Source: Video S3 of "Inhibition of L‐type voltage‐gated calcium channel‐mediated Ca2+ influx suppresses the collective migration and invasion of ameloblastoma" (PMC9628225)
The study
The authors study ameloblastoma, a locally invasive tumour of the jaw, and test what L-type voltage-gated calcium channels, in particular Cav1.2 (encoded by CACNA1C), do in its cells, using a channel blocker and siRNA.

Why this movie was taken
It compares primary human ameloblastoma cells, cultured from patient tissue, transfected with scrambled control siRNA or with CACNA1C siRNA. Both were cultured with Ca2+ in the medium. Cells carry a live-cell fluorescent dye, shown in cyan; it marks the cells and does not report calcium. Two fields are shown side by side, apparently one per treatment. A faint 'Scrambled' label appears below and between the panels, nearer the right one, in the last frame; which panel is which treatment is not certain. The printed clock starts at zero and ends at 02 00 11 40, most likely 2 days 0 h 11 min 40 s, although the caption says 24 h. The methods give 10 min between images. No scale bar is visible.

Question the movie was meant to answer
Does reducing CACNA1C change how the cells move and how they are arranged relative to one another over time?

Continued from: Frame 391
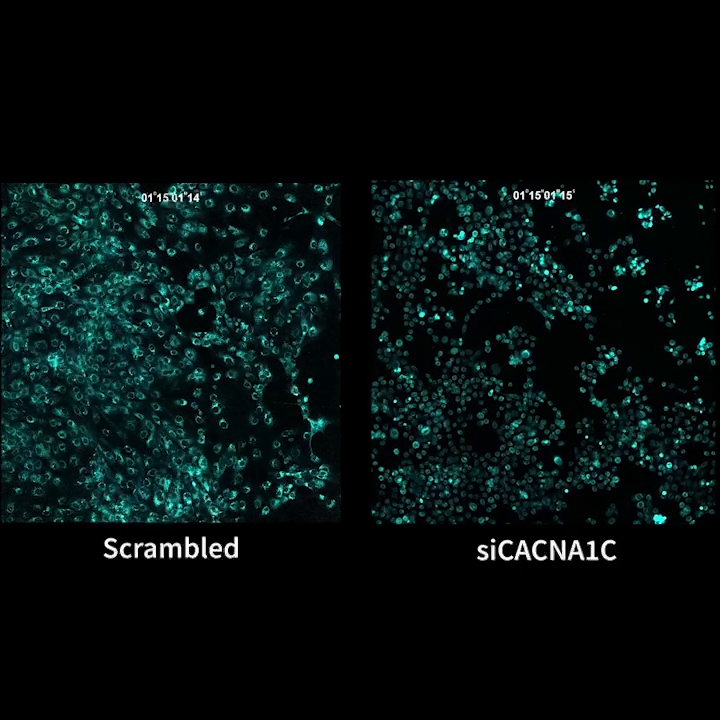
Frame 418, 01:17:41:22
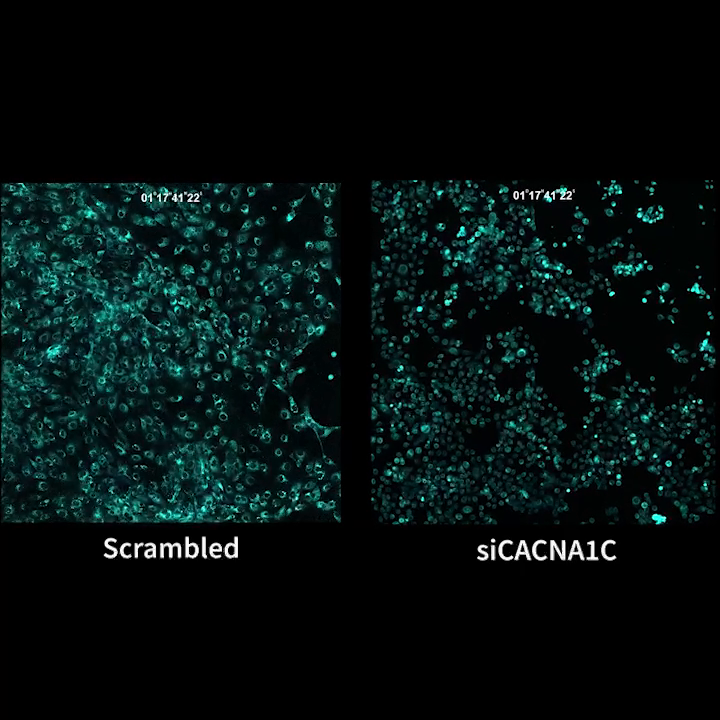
Control ameloblastoma cells complete the closure of the open centre, turning most of the field into a nearly continuous sheet. The last hole closes unevenly: the cell inside it joins the rim by about 39:20, cells then push in and divide it into pockets, and only small gaps remain by 40:40. These are almost filled by 41:40. Closure by intrusion from individual cells fits crawling better than a smooth contractile ring, although rim tension could help. As the open ground disappears, the cells slow: local movement falls to about half its value at 37:00, probably because crowded neighbours leave little space to crawl into. The flank gap also fills with spaced cells, so its earlier separation was temporary. Within the mass, cells gather from about 40:20 into a new dense focus with streaming, elongated neighbours and a thin, straight process, suggesting that local pulling continues after fusion. The branched cell at the remaining outer gap stays stretched.

Knockdown cells lose their single-file arc, which breaks up by about 41:10, leaving the space between upper and lower sheets open. Their strand was therefore not reinforced by followers, probably reflecting weaker collective advance or adhesion; density still confounds the comparison.

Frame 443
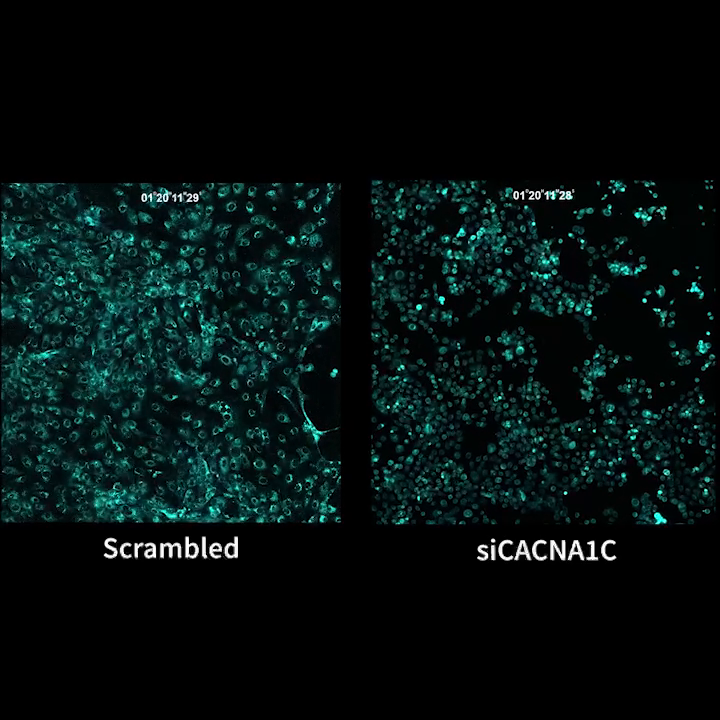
Control ameloblastoma cells keep their nearly continuous sheet but redistribute within it, more slowly than before closure. The dense focus inside the former mass stays recognisable to about 42:30, then draws out along one side by 43:00 and breaks into several smaller, dimmer patches by 44:10, while its thin, straight process is lost. Local pulling is therefore transient: cells probably relax and crawl past each other, exchanging neighbours without losing the sheet's continuity. A small, persistent cluster narrows into a streak, and a slit-like gap opens beside bright cells near the former focus, so uneven tension probably remains.

At the outer gap, the branched cell and its neighbours draw into long, curved strands along the rim, sharpening from about 43:00. The gap barely shrinks, so these strands probably bear tension without yet closing it.

Knockdown cells make their largest fusion yet. The channel between the left and right lower sheets narrows and is bridged by about 43:00, leaving a pocket that is almost closed by 44:10, so the lower half becomes one broad, though perforated, sheet. Above it, the clump between the sheets tightens, a rounded gap in the upper sheet becomes clearer and the wide spaces stay open. Cells lacking CACNA1C can thus join fronts, only later and over shorter distances; density still confounds the comparison.

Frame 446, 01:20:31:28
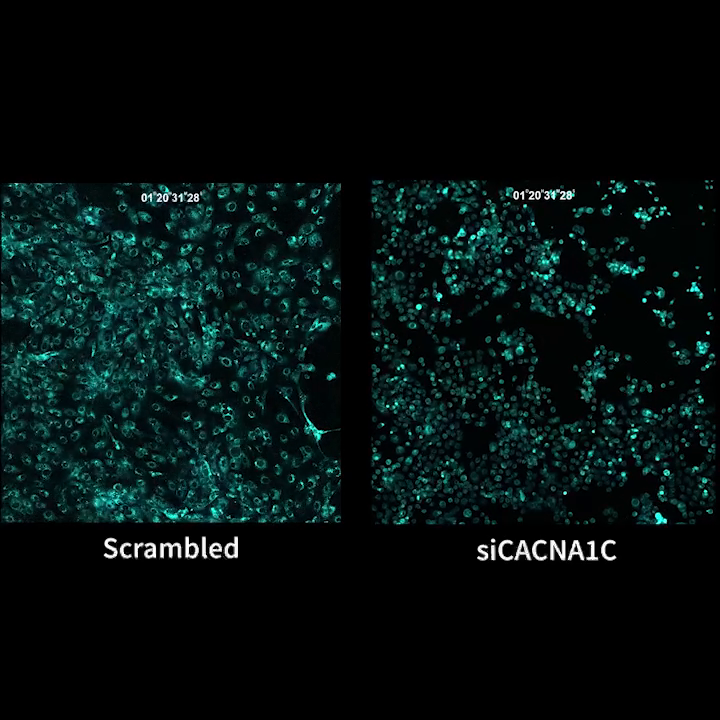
Control ameloblastoma cells hold their nearly continuous sheet over these twenty minutes, with only small adjustments in tension and spacing. At the outer gap, the branched cell keeps a bright, compact body and stays anchored to the rim, but its inner strand becomes fainter and harder to follow toward that body, and its lower process dims. Its processes are probably thinning or starting to let go, although they may only be leaving the focal plane. The gap itself does not clearly shrink, which still fits strands that bear load without drawing the edges together. Inside the sheet, the patch left from the former dense focus loosens slightly and the slit-like gap beside it persists, so the relaxation described earlier continues slowly.

Knockdown cells keep their groups, rounded bodies and open spaces, with only slight jostling. Because the control also changes little over so short an interval, this stillness adds no new evidence about Cav1.2.

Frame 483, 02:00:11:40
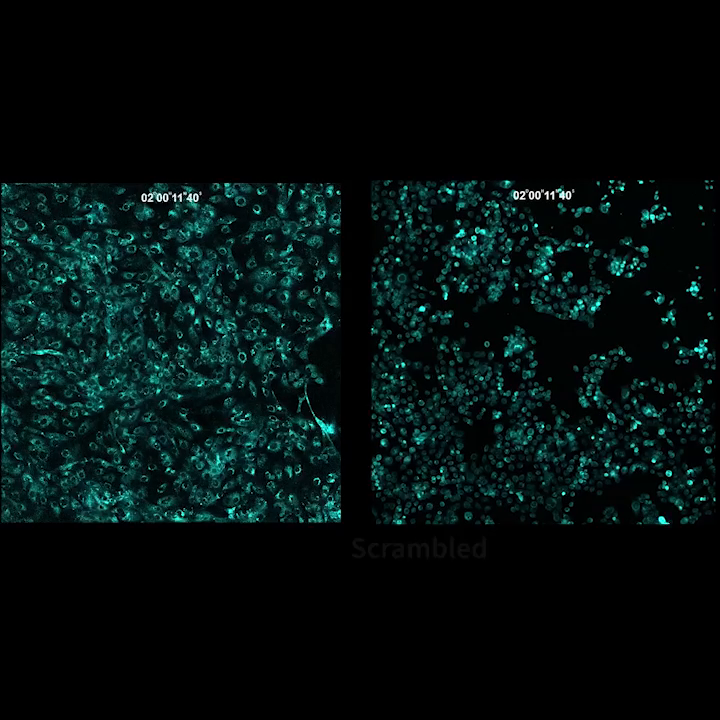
Control ameloblastoma cells begin dividing the outer gap while the branched cell keeps bearing load. By about 45:40 a few sheet cells bulge into the middle of the gap, and two rounded cells that had been loose in the opening dock onto them. By about 46:30 this small bridge meets the upper end of the main process and partly separates the opening into pockets. The main process lasts to the end, but the inner strand lets go: by about 47:00 its cell is rounder, between the sheet and the main process, and by the end it touches that process. Crawling and capture of loose cells, rather than strand shortening, probably drive this partial closure. A small dense patch in the lower sheet sharpens by about 45:40, then loosens, another transient pull.

Knockdown cells rearrange locally: the elongated central clump opens into an arc, the upper sheet's rounded gap becomes more fully ringed, and the joined lower sheets persist around a slightly wider gap. The large spaces above and beside them stay open.

Across the movie, control colonies become a nearly continuous, remodelling sheet that slows as it closes. Knockdown cells start denser, move less, fuse slowly in the lower half and keep rounder bodies. This supports Cav1.2 helping cells spread, pull and advance collectively, but calcium was not measured and density still confounds the comparison.

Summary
Ameloblastoma cells probably balance crawling on the substrate against junctions and actomyosin tension that hold neighbours together. The scrambled control cells begin as sparse islands, compact by about 6 h, fuse into larger colonies by 12 h, and round up while shedding cells by 18:40. From about 20 h they spread. Single-file strands link colonies, movement peaks near 27 h as cells also stream in from the field's edge, and by 30:20 the colonies surround an open centre. Many contacts are reversible: strands snap, a fused flank parts and refills, and dense foci form and disperse. The open centre is a small hole by 39:00 and almost closed by 41:40, when local movement has fallen to about half. By 48 h labelled coverage has risen from about 14% to over 70%, with one outer gap.

The CACNA1C-knockdown cells begin denser, in broad sheets, and also close small gaps in the first hours. They move less but are not static. They form transient strands (about 9:20 and 38:40), and their lower sheets and central group join step by step, forming one perforated sheet by about 43-44 h. The upper spaces stay open at 48 h.

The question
Yes for the association, not for the cause. At about 2 h, cells in both fields move equally little. From about 4:30 the control's neighbourhoods shift farther than the knockdown's in the same time, by two- to nearly fourfold at most times until about 41 h and by nearly twofold or more after the sheet closes. Arrangement diverges too: control islands become a nearly continuous sheet, whereas knockdown cells fuse later, over shorter distances and incompletely. Knockdown thus goes with slower movement and remodelling, not with loss of the ability to touch, line up or fuse. The movie does not show that Cav1.2 loss caused this: there is one field per treatment, starting cell number differs nearly threefold, and knockdown, calcium, junctions and viability are not shown. The movement measure follows small neighbourhoods, not tracked cells. The clock's 48 h conflicts with the caption's 24 h, but about 290 distinct images at 10 min intervals fit 48 h.

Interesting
1. Strand-making and fast movement dominate in the control but are rare and slow in the knockdown, whose bodies are somewhat smaller and rounder. In other cancer cells, L-type channels stabilise filopodia and help them mature into adhesions (PMC5146291), and in smooth muscle cells an L-type blocker reduces migration and branching connections (PMC9424768). Cav1.2 could similarly help a first contact to hold. The movement difference is clear, the mechanism a guess. Test: match density, image actin, talin and E-cadherin, use a second siRNA and rescue CACNA1C.

2. Cell number rises more than twofold in the control field but not in the knockdown. Inflow from the field's edge between about 24 and 32 h explains part; division may add to it, since CACNA1C knockdown lowers Ki67 and PCNA in ameloblastoma cells (PMC9440535). Less proliferation could itself leave spaces open. An isolated control island spread without obvious cell gain, so spreading matters too. Test: track nuclei with a histone reporter over a wider field and block proliferation.

3. Bright, clumped knockdown cells become conspicuous in the sparse side of the field by 12:30 to 18:40; cover there dips slightly, then recovers without filling in. In the companion gel movie a knockdown spheroid barely changes area over 45 h while the scrambled one expands more than tenfold. Poor attachment, stress or death could contribute to both. Confidence is low, because piled-up cells also look brighter. Test: add live caspase and membrane-integrity reporters, and measure adhesion.

